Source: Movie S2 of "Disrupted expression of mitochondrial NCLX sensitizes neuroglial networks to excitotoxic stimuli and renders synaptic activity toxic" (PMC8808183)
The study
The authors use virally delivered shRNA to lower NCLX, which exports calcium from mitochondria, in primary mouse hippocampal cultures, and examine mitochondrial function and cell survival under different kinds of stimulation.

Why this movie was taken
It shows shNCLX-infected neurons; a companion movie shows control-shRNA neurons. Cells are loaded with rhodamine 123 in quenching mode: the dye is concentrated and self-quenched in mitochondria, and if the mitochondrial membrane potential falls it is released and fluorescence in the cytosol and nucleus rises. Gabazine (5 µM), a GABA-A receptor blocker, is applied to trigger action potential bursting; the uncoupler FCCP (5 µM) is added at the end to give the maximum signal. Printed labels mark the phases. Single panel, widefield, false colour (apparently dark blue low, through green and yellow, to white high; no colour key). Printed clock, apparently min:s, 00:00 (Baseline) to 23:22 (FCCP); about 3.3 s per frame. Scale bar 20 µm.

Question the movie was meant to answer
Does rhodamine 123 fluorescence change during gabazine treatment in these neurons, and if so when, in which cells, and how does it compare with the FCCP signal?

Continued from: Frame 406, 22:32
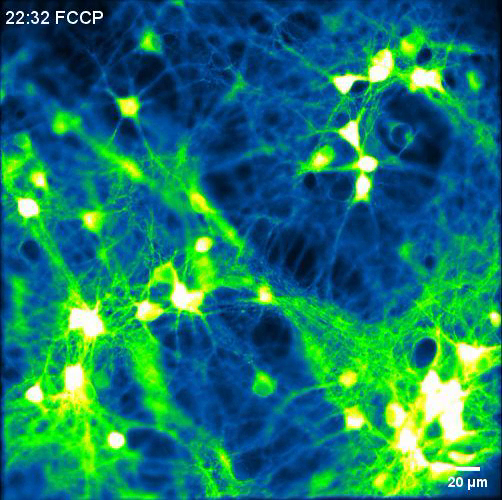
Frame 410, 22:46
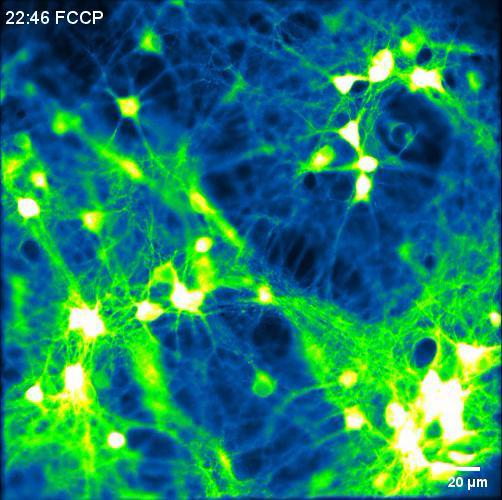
FCCP's release of rhodamine 123 is almost complete, and only slow responders still gain over these 14 seconds. In the oval soma near the dense cluster, the dimmer rounded part fills steadily until it nearly matches the rest at the top of the scale and its rim almost disappears. This supports the earlier reading of a nucleus equilibrating with dye from the cytoplasm. The soma beside the arched pair also saturates further, and an elongated cell at the dense cluster's lower edge gains.

Blurred patches within the thick fibre bundles brighten slightly too. They are probably cells or mitochondria-rich processes lying deeper, where drug arrival or dye exit is slower.

Most other neurons hold their plateau without fading, so released dye is not visibly escaping the cells on this timescale. The star-shaped neuron and the ring-shaped cell remain level, and the neuron that collapsed below the upper cluster stays saturated. Unsaturated cells can now be scaled to a near-maximal FCCP signal: gabazine had taken the far-edge neuron about 85% of the way on the display scale and the star-shaped one about half. For saturated cells the true maximum is higher than shown, so the neuron below the upper cluster had covered at most about three-quarters.

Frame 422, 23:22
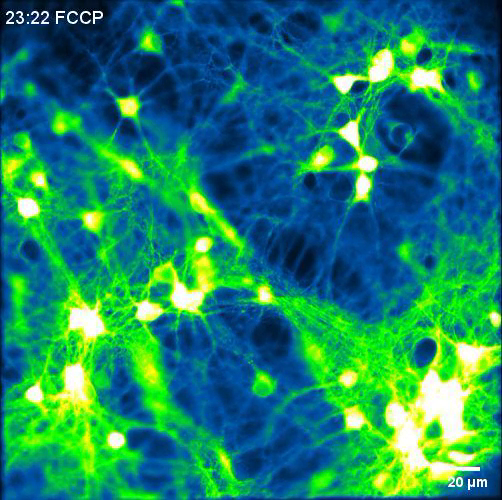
The neurons have reached their FCCP plateau, or nearly so: over these 36 seconds the field gains only about 3%, mostly in a few slow somata and deep patches near the central bundle, and the creep is levelling off. With protons crossing the inner membrane freely, mitochondria probably hold almost no potential and have released nearly all the rhodamine 123 they can. The dye stays in the cells without visible fading, so leakage over tens of seconds is small. The ring-shaped cell keeps its darker centre, consistent with little dye to release.

Against this maximum, gabazine depolarised a scattered minority at different times: a few abruptly and to a large degree, like the far-edge neuron at about 85% of its FCCP signal, and others slowly and partly. The neuron below the upper cluster had reached at most about three-quarters of its maximum. Most neurons held dye that only FCCP freed. Saturation prevents scaling the brightest cells. The control-shRNA culture also shows scattered late depolarisation, but in about three cells rather than a dozen or so. Calcium overload without NCLX is a plausible cause of the excess, but calcium, knockdown level and firing are not measured here, and one culture of each kind cannot establish it.

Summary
The neurons' mitochondria pump protons to hold a membrane potential, which powers ATP synthesis and draws in calcium during firing. Without enough NCLX, that calcium should leave the matrix poorly. Through the first minute of baseline no neuron released dye, although a minority of somata were already bright and the whole field faded slightly.

One small neuron began to depolarise at about 01:25, before gabazine (label from 02:00), then rose faster under it and kept climbing for several minutes. Later failures were scattered and staggered: an upper-cluster edge neuron at 07:36–08:50, then three widely separated neurons from 09:48 to 11:44. Dye filling formerly dark nuclei marked true release in at least two of these. Several others lost potential slowly and partly: the granular neuron, the lower soma of the arched pair, the soma beside the brightest one in the dense cluster, the star-shaped neuron from about 13:50, and the middle soma of the upper cluster, which sped up near the end. The abruptly collapsed neurons stayed high but fluctuated, some losing and regaining a third of their gain. Most dim neurons held.

From 22:12, FCCP made the inner membrane leaky to protons and freed dye across the network, with a near-plateau by 23:22. Calcium overload reaching a cell-specific threshold, perhaps opening the permeability transition pore, is plausible but was not measured. Similarly delayed, cell-by-cell collapse is known in neurons under toxic glutamate (PMC9313431).

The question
Yes, rhodamine 123 rises during gabazine, but in individual cells at different times. The first cell was already failing at baseline. The 07:36–11:44 collapses are the clearest, and slower rises continue to 22:00. Compare 07:00 with 20:34.

FCCP then raises most neurons strongly, so the majority had kept releasable dye. On the display scale, gabazine took the far-edge neuron to about 85% of its FCCP signal, the star-shaped one to about half, and the neuron below the upper cluster to at most three-quarters, because its FCCP signal saturates. Most other cells reached a tenth or less.

In the control-shRNA movie, about three neurons also depolarise during gabazine, to roughly half of their FCCP signal, against a dozen or so here. NCLX loss therefore probably makes failure commoner and deeper rather than creating it, but this is one culture of each kind. Saturation limits the size estimates. Bright somata at baseline occur in both cultures, so they are not specific to the knockdown.

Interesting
1. The isolated bright neuron fades steadily by about a fifth during gabazine, and FCCP brings it back only part of the way. It may have lost dye through a failing plasma membrane or held too little for quenching; a pH-sensitive infection marker is another possibility. The fading is clear, the cause uncertain. Test: unloaded infected cells, a viability dye, and TMRM.

2. Abrupt collapse and slow, partial loss coexist, and collapsed neurons then swing over a minute or more, out of step, while neighbours stay flat. Mitochondria may partly repolarise and fail again; cell swelling is an alternative. Moderate confidence. Test: cyclosporin A or cyclophilin D loss, with matrix calcium imaging and a volume dye; pore block should selectively prevent abrupt collapses.

3. Several collapsing neurons have small, compact somata, and one has long opposed processes. Certain types, perhaps interneurons, may be more vulnerable. Low confidence, with so few cells. Test: label GABAergic neurons, record each cell's firing and knockdown level, and compare collapse times.

